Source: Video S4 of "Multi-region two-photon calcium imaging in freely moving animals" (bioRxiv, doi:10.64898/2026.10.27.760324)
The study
The authors build MINI2P-II, a 1.1-g head-mounted two-photon miniscope, and test it in freely moving mice and in adult and juvenile zebra finches.

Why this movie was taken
It is the adult-bird demonstration. A 130-day-old, 16-g male carrying the miniscope is placed with a female and both interact freely; the bird with the cable on its head is the male. AAV-GCaMP6s was injected into his HVC, a premotor area for song control; GCaMP6s is brighter when calcium rises. Top left: greyscale two-photon view of HVC, one field of view, 3-frame running average; a white box is shown there whenever the male is singing. Top right: external camera. Bottom right: spectrogram of the sound track (about 10 Hz to 10 kHz, colour = amplitude), with a moving vertical bar at the current time. Bottom left: text labels. Imaging is 14.5 Hz, replayed in real time; the printed clock runs from 0.00 to 14.42 s. No scale bar.

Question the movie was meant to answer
How does fluorescence of HVC cells vary over time, and does it relate to the male's sounds and behaviour?

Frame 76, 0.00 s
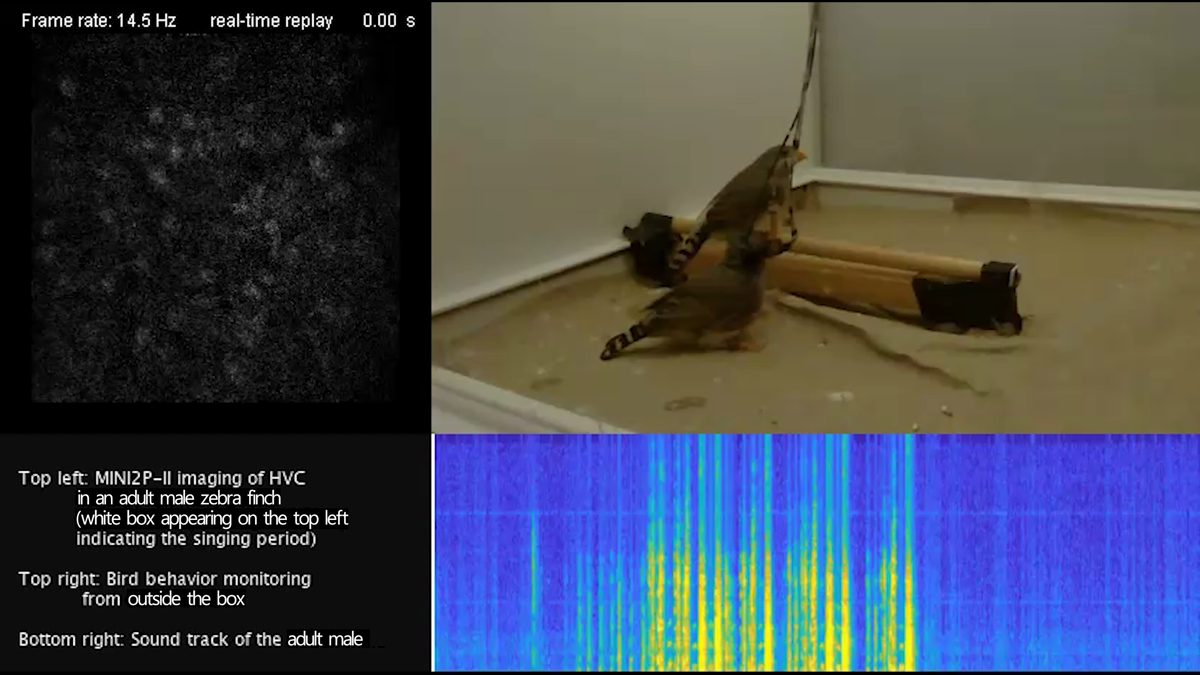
The system is a courting male zebra finch's song circuit, viewed in HVC. In other work, HVC neurons projecting to RA each fire one or a few brief bursts at fixed moments of the motif, together forming a sequence that drives RA and, through brainstem motor neurons, the syrinx and breathing. Other HVC neurons project to Area X in the basal ganglia loop used for learning, and local inhibitory interneurons fire more densely through song. Nothing here identifies which classes express GCaMP6s. The indicator's slow decay and the running average will also blur millisecond bursts into longer calcium transients, so the test is whether cells brighten around song, not their exact firing order.

HVC now appears to be near baseline. Scattered somata are faintly visible above a dim background, and none stands out strongly; their unequal brightness could reflect resting calcium, GCaMP6s expression or depth, which one frame cannot separate. The male is not singing: no white box is shown, and the time bar sits in a quiet stretch ahead of the dense sound bursts. The birds are already close, one on the perch and one on the floor beside it; the cable probably leads to the floor bird, making him the male. A female nearby is a strong natural trigger for directed song.

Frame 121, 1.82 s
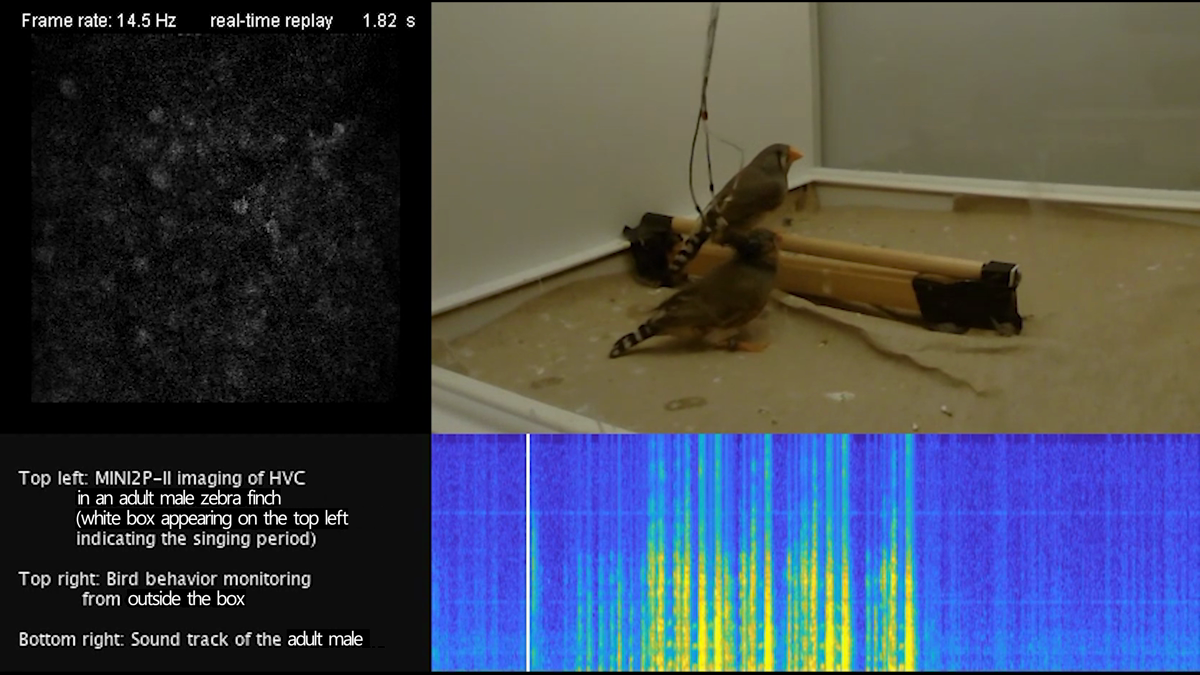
HVC stays mostly quiet while the male turns and lifts his head beside the female. The cable swings with the floor bird's head, and the headpiece briefly comes into view, confirming him as the male. Despite this large movement, the population shows no shared rise in GCaMP6s fluorescence, so head turning alone does not visibly recruit these cells together. This is a useful comparison for the song to come.

One soma near the centre of the field stands out more than at the start and keeps its modest brightness through most of the interval. It may be spiking sporadically, which holds its calcium up, but a slight focal shift as the head moves could do the same. Its class remains unknown.

The male is still not singing, as no white box is shown. The time bar is just reaching a brief isolated sound, so the change in this soma precedes that sound. One cell cannot show that HVC is preparing to vocalise.

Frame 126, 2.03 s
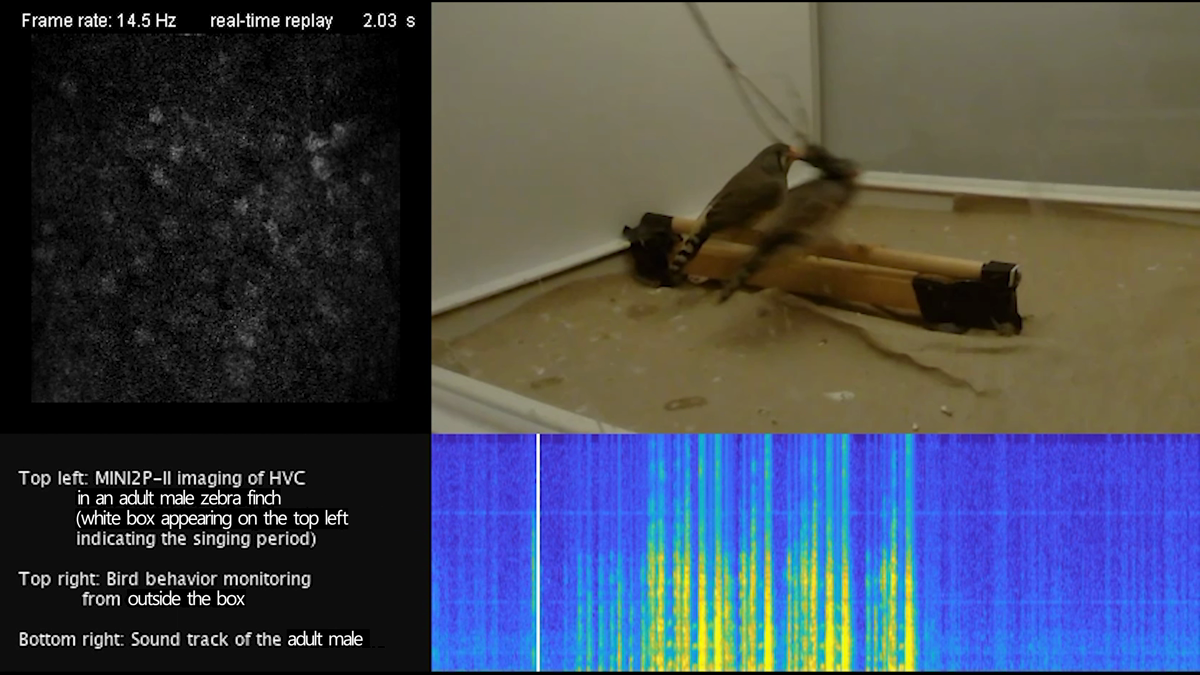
The male launches from the floor to the perch beside the female in about 0.2 s. His legs and wings probably power this burst through motor pathways outside the song circuit, and his head arrives close to her beak. He is approaching her but not yet singing, as no white box is shown. The brief isolated sound passes during the leap, so it may be wing or take-off noise, or a call from either bird.

HVC begins to brighten as he leaves the floor. The diffuse background, flat until 1.86 s, rises by about a fifth by 2.03 s, and a small cluster of somata near one edge brightens with it, while the central soma dims. A background that lifts across the whole field could be early neuropil and out-of-focus activity before song, but a step this abrupt, during the fastest head acceleration so far, could also be a change of focal plane. The central soma's quick fading points the same way, since GCaMP6s usually decays over several hundred milliseconds. Most other somata keep their positions, so there is no large sideways shift. What the signal does once he settles will help separate the two.

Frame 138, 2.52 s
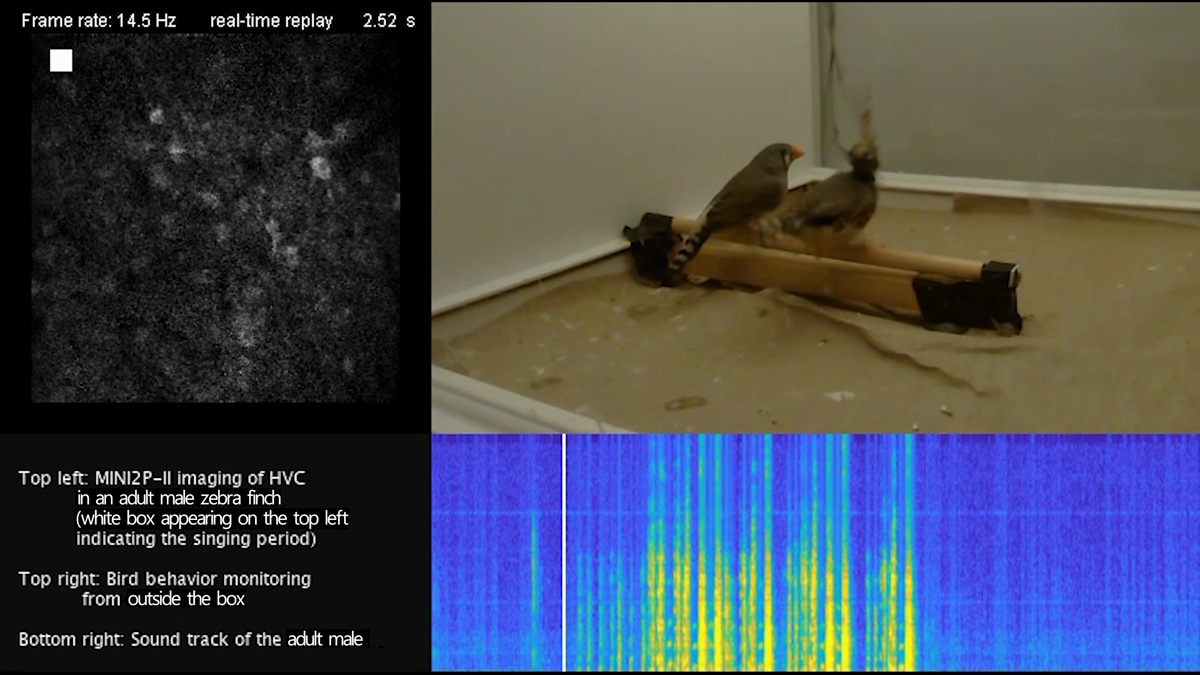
A few HVC cells become active on a rising background, which fits early recruitment around song onset. One edge-cluster soma jumps as the male lands, peaks by about 2.15 s, fades partly, then climbs again to 2.52 s. A second soma, toward the interior of the field and touching the multipolar cell's lower end, brightens within about 0.2 s of landing and then fades slightly. Each quick rise and slower fall fits GCaMP6s reporting a brief burst. Because the edge soma dips and recovers while others nearby do not, calcium explains it better than a focal shift. The diffuse background holds level for about 0.2 s after landing and then starts a slow climb, which a single jolt of the focal plane would not produce.

The male perches beside the female, and his head and tail swing rapidly, probably as he orients to her in courtship. The white box comes on at 2.10 s, yet the time bar is still in the quiet gap before the weak sound pulses. These cells may therefore be firing before audible song, as many RA-projecting HVC neurons do in other work (PMC6592689), but an annotation or sound offset could also explain the gap.

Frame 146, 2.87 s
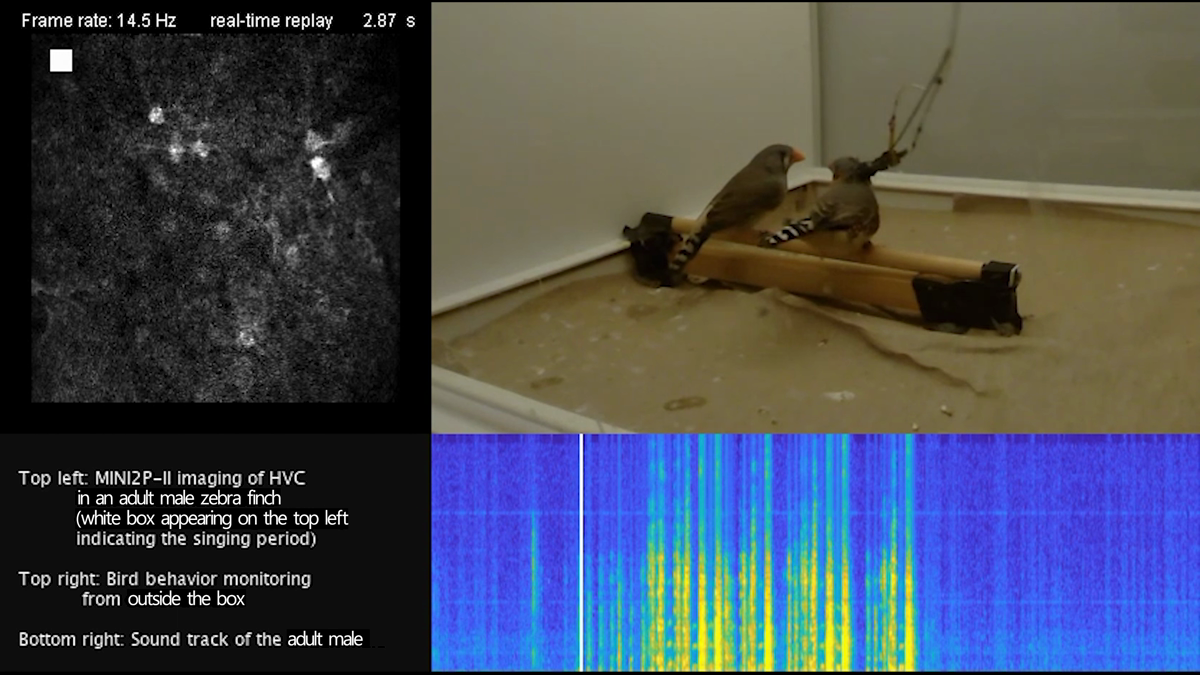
HVC is recruiting more cells as the male reaches the first weak sound pulse. The brightest edge-cluster soma climbs steadily, and a thin process extending from it becomes clear, as expected if spiking raises calcium in both soma and dendrite. On the opposite side of the field, a trio of somata also brightens, with one member emerging from near background, and a lower soma becomes distinct last.

Beneath these cells the diffuse background keeps climbing and is now about twice its resting level. It probably combines active neuropil with cells above and below the plane, so much more tissue may be engaged than the few bright somata suggest. The two signals differ: individual somata rise several-fold, while some cells near the centre gain nothing over the background.

The rise starts while his head is held fairly steady, which favours activity. The final, larger step follows a quick head turn, so a focal shift may add to it.

The weak pulses are probably introductory notes, which in other work repeat before the motif and are thought to reflect motor preparation (PMC13471931). Calcium rising before and into them fits that role, though GCaMP6s and the running average blur exact timing.

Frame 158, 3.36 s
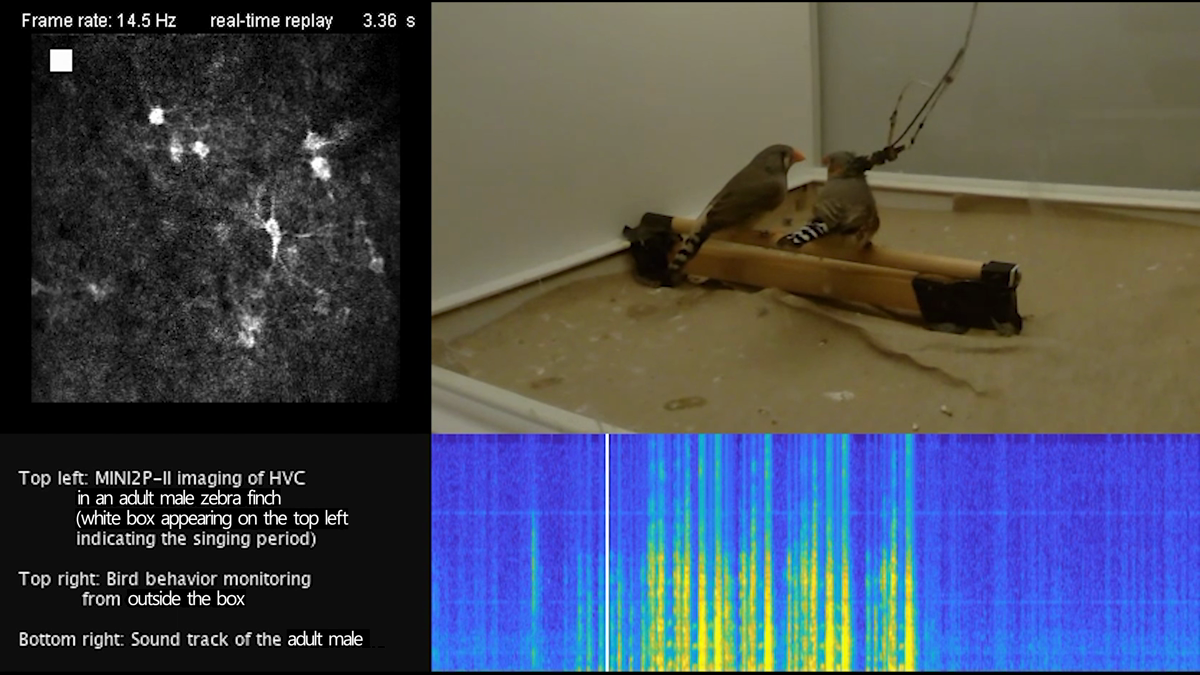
HVC recruitment deepens during the probable introductory notes, about 0.7 s before the dense song. Between the edge cluster and the centre, one multipolar neuron climbs from a faint trace to one of the brightest cells by 3.22 s and stays bright, its branching dendrites now visible. Back-propagating spikes and synaptic input probably raise calcium throughout the cell. The climb outlasts the roughly 0.2 s averaging window, suggesting repeated spiking rather than one brief burst. An interneuron is possible, but this shape cannot settle its class. Some of the fine structure noted earlier was probably this cell.

The topmost soma of the trio also strengthens, somata with thin processes appear near both lateral edges by about 3.0-3.1 s, and signal spreads beside the lower soma. The male's head and cable keep swinging, so changes in faint structures may include a focal shift. The multipolar cell's steady rise, while established somata hold position, favours activity.

Recruitment of somata is therefore staggered, and it rides on a diffuse background that has reached about 2.5 times its resting level, as if neuropil and out-of-focus cells were being drawn in as well.

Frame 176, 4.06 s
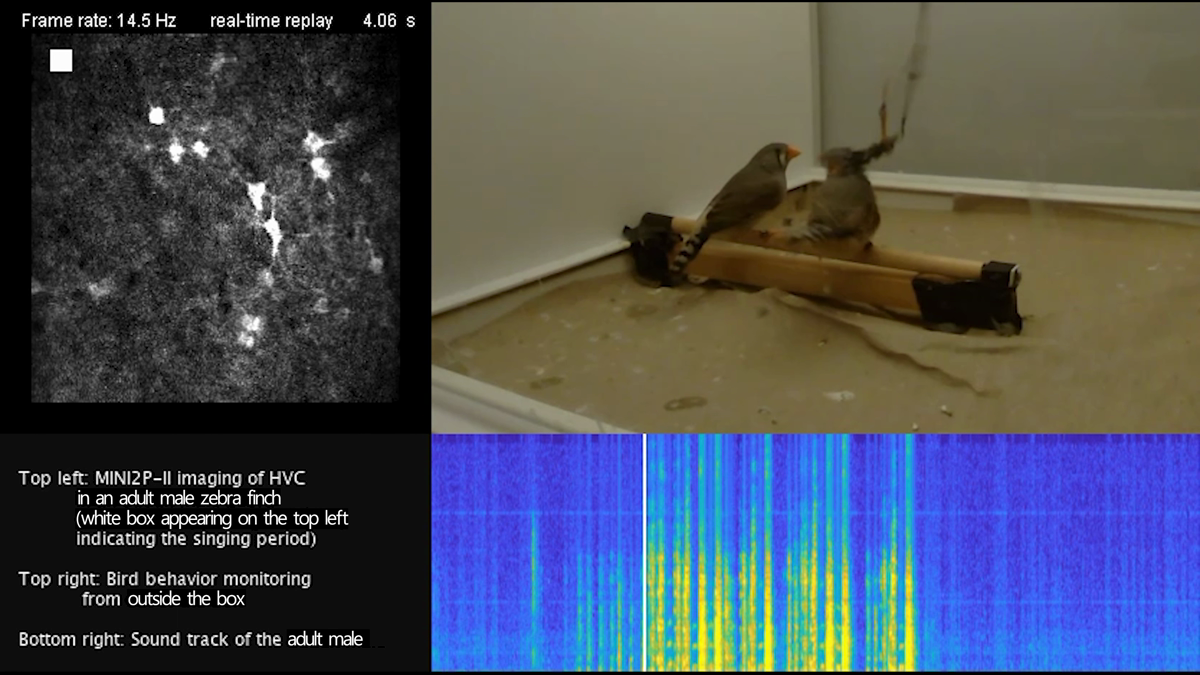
HVC adds a strongly active neuron during the last weak pulses, so several cells are already bright when the time bar reaches the dense song at 4.06 s. A soma touching the multipolar neuron's upper side is barely visible at 3.43 s, clear by 3.57 s and among the brightest by 3.71 s, then stays bright. This rise is about as fast as the running average can show, fitting a burst. GCaMP6s decay or further spikes could sustain it. Its neighbour had climbed more gradually, so adjacent cells are recruited at different times.

The multipolar soma brightens further until about 3.8 s. Its fine dendrites then fade by 4.06 s, perhaps because thin processes clear calcium faster, though the male's rapid body swing could shift focus slightly. The trio's two lower somata strengthen, and a small soma below the multipolar cell emerges late. Bright somata hold position, and the new cell appears before the largest swing, favouring activity linked to preparing or starting the motif.

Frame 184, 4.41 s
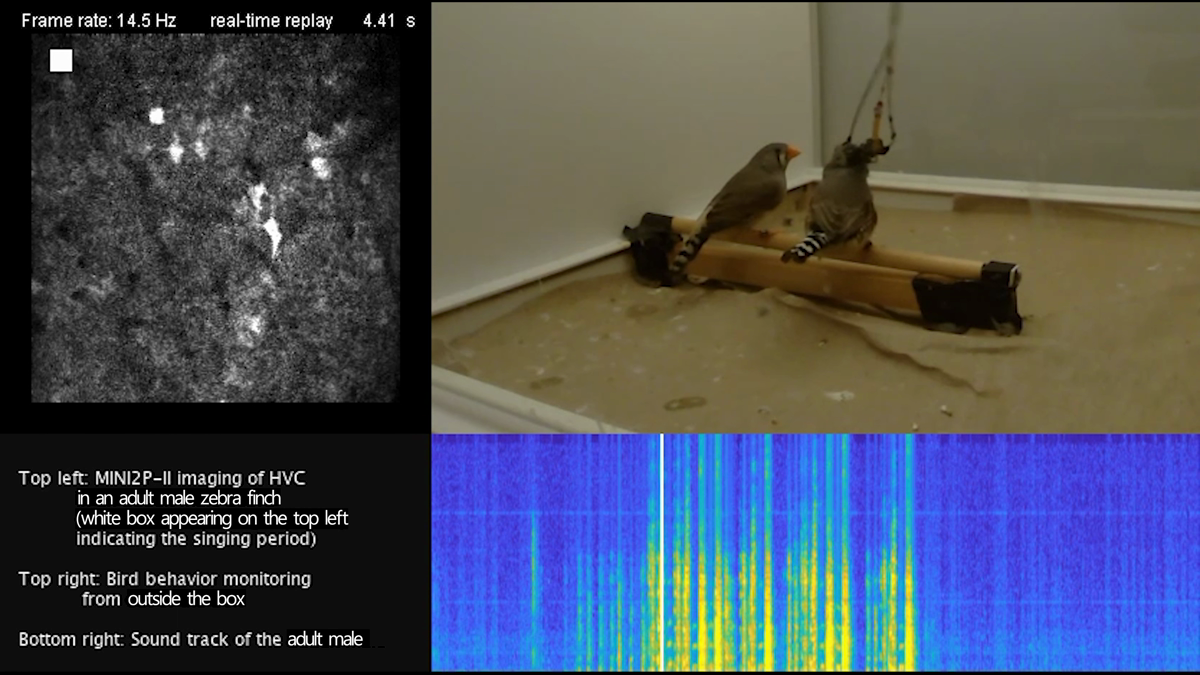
HVC switches from the introductory-note pattern to the song pattern as the male enters the dense sound. The diffuse background, which had nearly levelled off during the last weak pulses, rises by about a quarter between 4.06 and 4.41 s, its steepest climb so far, as if neuropil and out-of-focus cells across the field were driven together at motif onset.

At the same time, many cells that led the introductory notes fade. The soma on the multipolar neuron's upper side is still bright at 4.27 s but clearly dimmer by 4.41 s, and one lower trio member, the edge cluster's upper soma, the lower soma pair and the small edge somata also lose signal. This gradual loss over 0.2-0.3 s fits cells that fired around the introductory notes and motif onset, then slowed or stopped while GCaMP6s decayed. One soma near the lower edge starts to climb from about 4.1 s instead.

The multipolar soma and topmost trio soma stay bright, perhaps through continued spiking, but display saturation could hide a decline.

A focal shift would not easily brighten the background while dimming scattered somata on this slow time course, so a change in the active subset is the better reading, though the male's movements may contribute.

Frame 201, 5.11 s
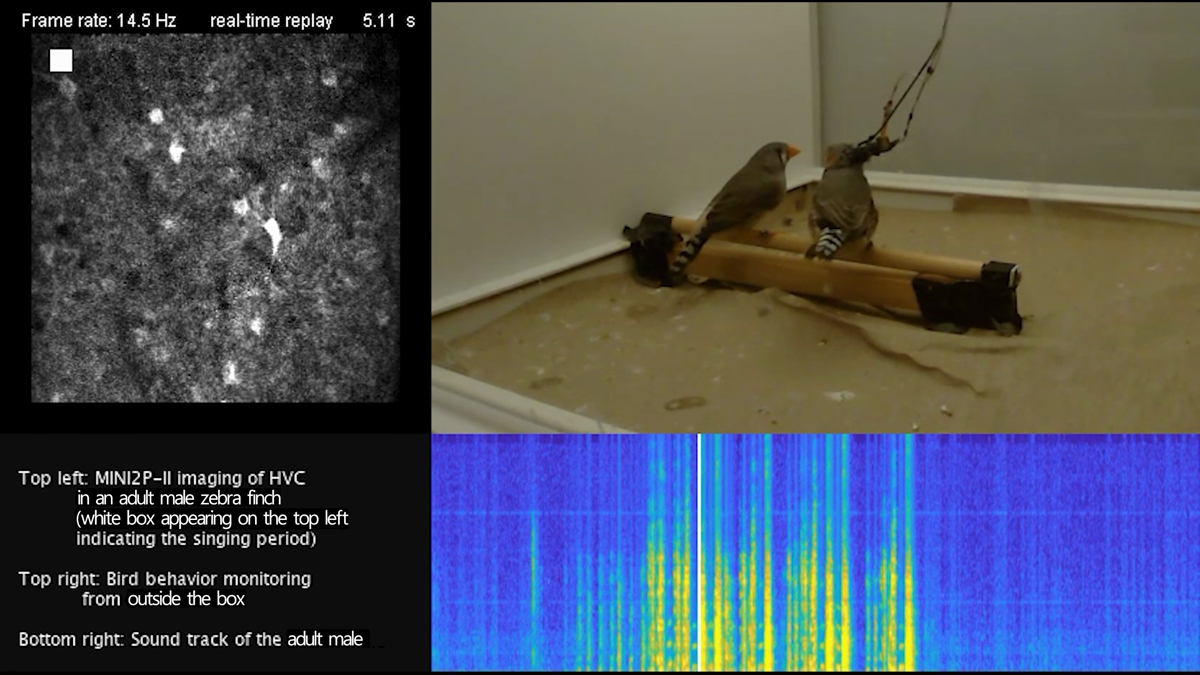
HVC swaps part of its active subset as the male sings through the first dense syllables, while the diffuse background levels off at about four times its resting value. The soma on the multipolar neuron's upper side keeps fading and is nearly lost by 5.11 s. The central soma just beside it, modestly bright before song, emerges from about 4.45 s and is strong by 5.11 s. One lower trio member disappears into the background while its partner holds steady close to display saturation, and the soma near the lower edge goes on climbing. Neighbours moving in opposite directions fit cells firing at different points in the song, as known from other work, with GCaMP6s decay overlapping new rises.

The multipolar soma stays bright and its fine dendrites reappear late, which suggests renewed or continued spiking rather than a single early burst. The topmost trio soma dims slightly.

The male shifts his body by about 4.62 s, and several faint somata and dark gaps become clearer afterward, so a small focal shift probably contributes. It explains the gradual rises less well, since they begin before that shift and continue after it.

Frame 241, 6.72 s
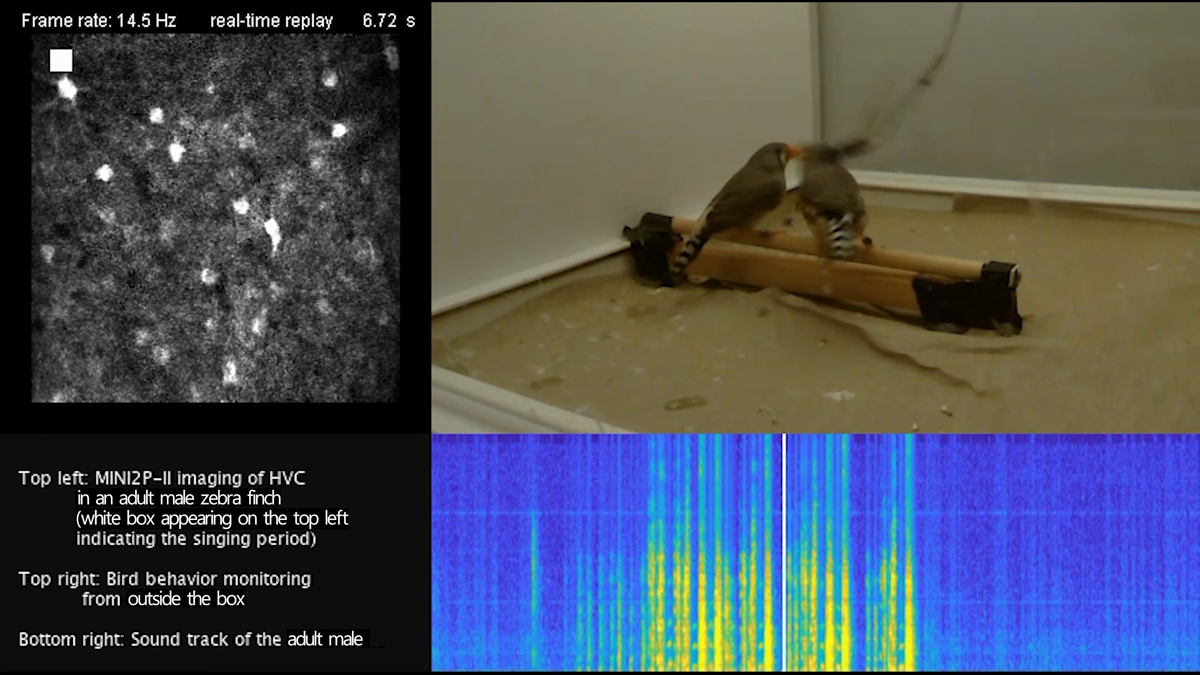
HVC now shows rises at matching points as the male repeats a song element. The loud syllable near 5.1 s and the two sounds before it recur about 1.25 s later, near 6.35 s, so he is probably into a second motif. A soma on one edge peaks at 5.4-5.5 s and again near 6.4 s, soon after loud syllables both times. The faded introductory-note cells, a lower trio member, the edge cluster's middle soma and the opposite-edge soma, return weakly together near 5.9 s.

Other cells join without an earlier match. The soma outward from the trio is indistinct at 5.60 s and bright by 5.88 s. As the stretch of song ends, a soma below the multipolar neuron and another inward from the trio rise from about 6.45 s and peak near 6.6 s. The corner soma climbs from about 6.1 s and brightens steeply at 6.5-6.7 s, mostly before the male's fast head swing at 6.72 s, which favours activity over a focal shift.

The diffuse background behaves oppositely: it falls by about an eighth from 6.40 s into the pause. Broad drive therefore seems to ease when sound stops, while a few cells fire at the ending.

